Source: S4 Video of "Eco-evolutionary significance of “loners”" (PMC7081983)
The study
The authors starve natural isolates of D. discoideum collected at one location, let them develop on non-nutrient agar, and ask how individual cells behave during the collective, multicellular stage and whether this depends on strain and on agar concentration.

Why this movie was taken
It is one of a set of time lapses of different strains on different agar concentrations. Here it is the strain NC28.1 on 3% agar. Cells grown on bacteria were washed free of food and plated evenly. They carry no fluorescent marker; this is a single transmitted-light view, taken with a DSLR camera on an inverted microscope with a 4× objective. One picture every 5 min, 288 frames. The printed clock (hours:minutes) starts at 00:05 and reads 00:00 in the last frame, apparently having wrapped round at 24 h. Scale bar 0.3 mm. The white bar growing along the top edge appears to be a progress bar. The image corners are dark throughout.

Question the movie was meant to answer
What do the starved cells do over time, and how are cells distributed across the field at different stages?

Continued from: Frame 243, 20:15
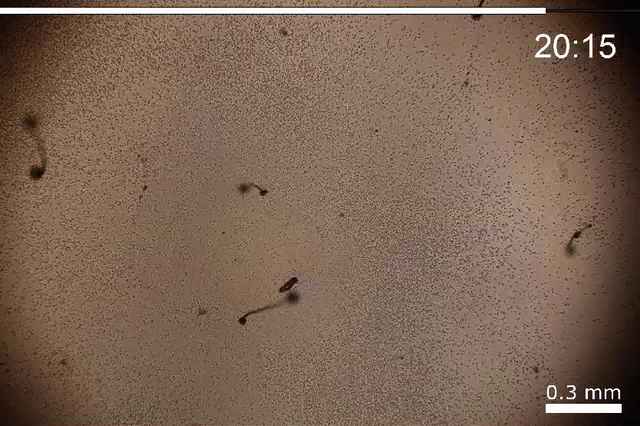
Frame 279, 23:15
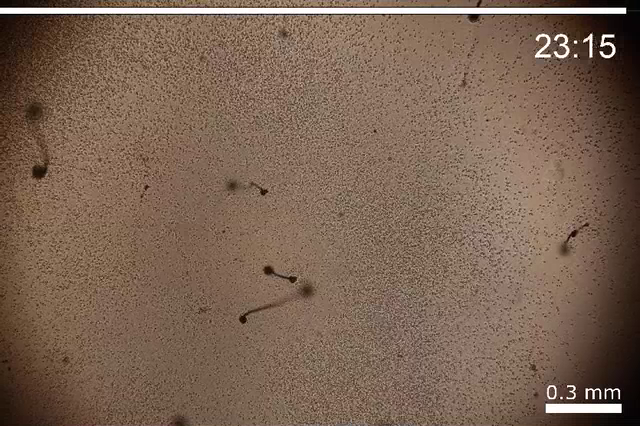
The last aggregate completes culmination almost where it formed, while its neighbours finish lifting their heads. Its finger draws in or stands up into a compact body by 20:45, so it did not go on to crawl as I had suggested. It then leans out by 21:45, narrows into a dumbbell by 22:15, and by 23:15 holds a rounded head about 0.1 mm from its base. Prestalk cells have probably built the thin neck while prespore cells moved outward. The head stays sharp, so this fruiting body probably leans close to the agar.

The larger mid-field fruiting body gains about 60 µm, mostly before 21:45, then nearly stops; the smaller plateaus by about 22:15. Stalk building is therefore probably ending as prestalk cells run out. A blurred body entering at the lower edge may be another head.

Single cells remain scattered even beside this last fruiting body. They have stayed out of every visible round of aggregation, making loners the best reading. Their pattern still rearranges over an hour or so, so at least some are alive and crawling, but they have slowed: typical steps are now only about 2 µm in 5 min, against at least 8 µm around 12:40. Starvation may be draining their reserves.

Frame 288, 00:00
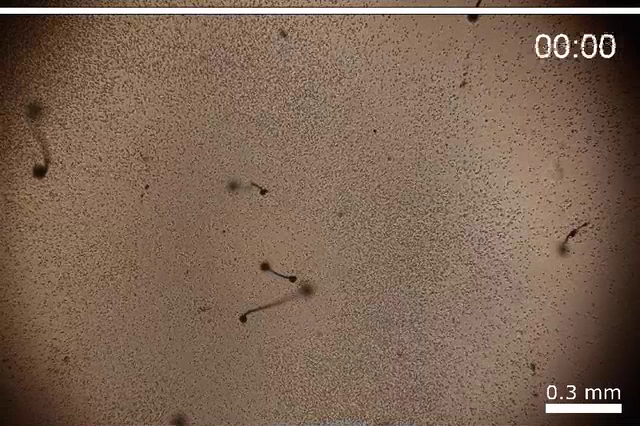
The last aggregate is still finishing its stalk as the movie ends, while the older fruiting bodies have stopped rising. Its sharp head moves about 20 µm farther from a fixed base, and the neck becomes slimmer and slightly curved. At roughly 0.4 µm/min, it gains less than half the earlier pace of its larger neighbour, as expected if few prestalk cells remain to extend the tube. The other heads hold within a few micrometres, so culmination is probably complete, although spore maturation cannot be seen.

At about 24 h, NC28.1 has split into a few fruiting bodies and many single cells left on the agar. These cells now barely move and form no new streams or mounds. They are sparser around the former right-hand mounds than toward mid-field, although the ground the upper-right mound had emptied has partly refilled since 12:40. How many stay behind therefore probably depends on local recruitment as well as on cell state, and the final map is partly blurred by their later wandering. They fit loners, but only refeeding would show that they can still grow.

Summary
Starved amoebae move from small cell groups to multicellular fruiting bodies, probably by relaying cAMP, crawling toward its source and adhering, though the signal is not visible here. The early groups dispersed into a near-even layer by about 04:35, except one small clump near the lower-left edge, beside which the first centre formed. Cells gathered at left-hand centres from about 06:20-06:35. Right-hand bodies appeared from 08:25 and drew streams from about 09:15. Mid-field mounds rose from about 09:00, the larger with short radial lines by 10:45. Streams drained into mounds by about 12:05. The left-hand mounds tipped at 11:00-11:20. Fingers followed, and the upper-left one became a slug by 12:40. Several slugs crawled and left the field or compacted by 16:20, probably steered by prestalk tips. Stalks carrying cell masses appeared between about 16:45 and 17:45, and the older heads had stopped rising by about 23:15. The latest aggregate drew in neighbours around 16:35-18:05, raised a finger only at 20:00 and was still lengthening its stalk at the end. Many single cells joined nothing, as loners would; they kept crawling, ever more slowly.

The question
The movie answers the question partly. It clearly shows starved cells dispersing, aggregating at separate times, migrating and culminating. It also shows a layer, clumped at 00:05 and near-even by 04:35, becoming a few mounds among unaggregated cells (11:00, 12:05), then slugs and compact bodies (16:45), then fruiting bodies with many scattered cells (final frame). On the right, where single cells can be made out, visible density fell from about 1,500-1,950 per mm² before aggregation to about 550-1,300 by 12:40; crowded cells are undercounted, so the true fall is larger. Ground emptied by the upper-right mound then rose from about 960 to 1,340 per mm² by 16:20 while neighbouring patches changed little, so remaining cells spread back. Low contrast hides cells in mid-field, so the fraction left behind is unknown. Their ability to regrow is untested. One strain on one agar concentration cannot show strain or agar effects.

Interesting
1. Single cells persist within the ground that right-hand streams crossed (11:00, 12:05) and later wander back into emptied ground, so the final loner map mixes local recruitment with movement afterwards. Neighbours may differ in readiness to respond, perhaps through nutritional state, which biases this split in lab strains (PMC4184345). I am confident of the pattern, not the cause. Tracking cells with a cAMP reporter, then refeeding them, would test both responsiveness and viability.

2. Mid-field centres formed late, with at most short radial lines, and cells stayed dense around them. One of them was still recruiting at 16:35-18:05, so some cells passed over earlier can still respond. Weak or late relay may limit recruitment there. I am moderately sure, since contrast affects visible density. Counting labelled cells over time and applying cAMP pulses locally would test this.

3. Five bodies began visible stalks within about an hour (16:45-17:45), although they aggregated up to two hours apart and migrated from hours to hardly at all; only the latest aggregate culminated hours afterwards. A shared environmental trigger, such as drying or ammonia loss, could align them, but chance or a common internal clock is plausible. I hold this loosely. Repeating it in many fields with controlled humidity and ammonia would test it.

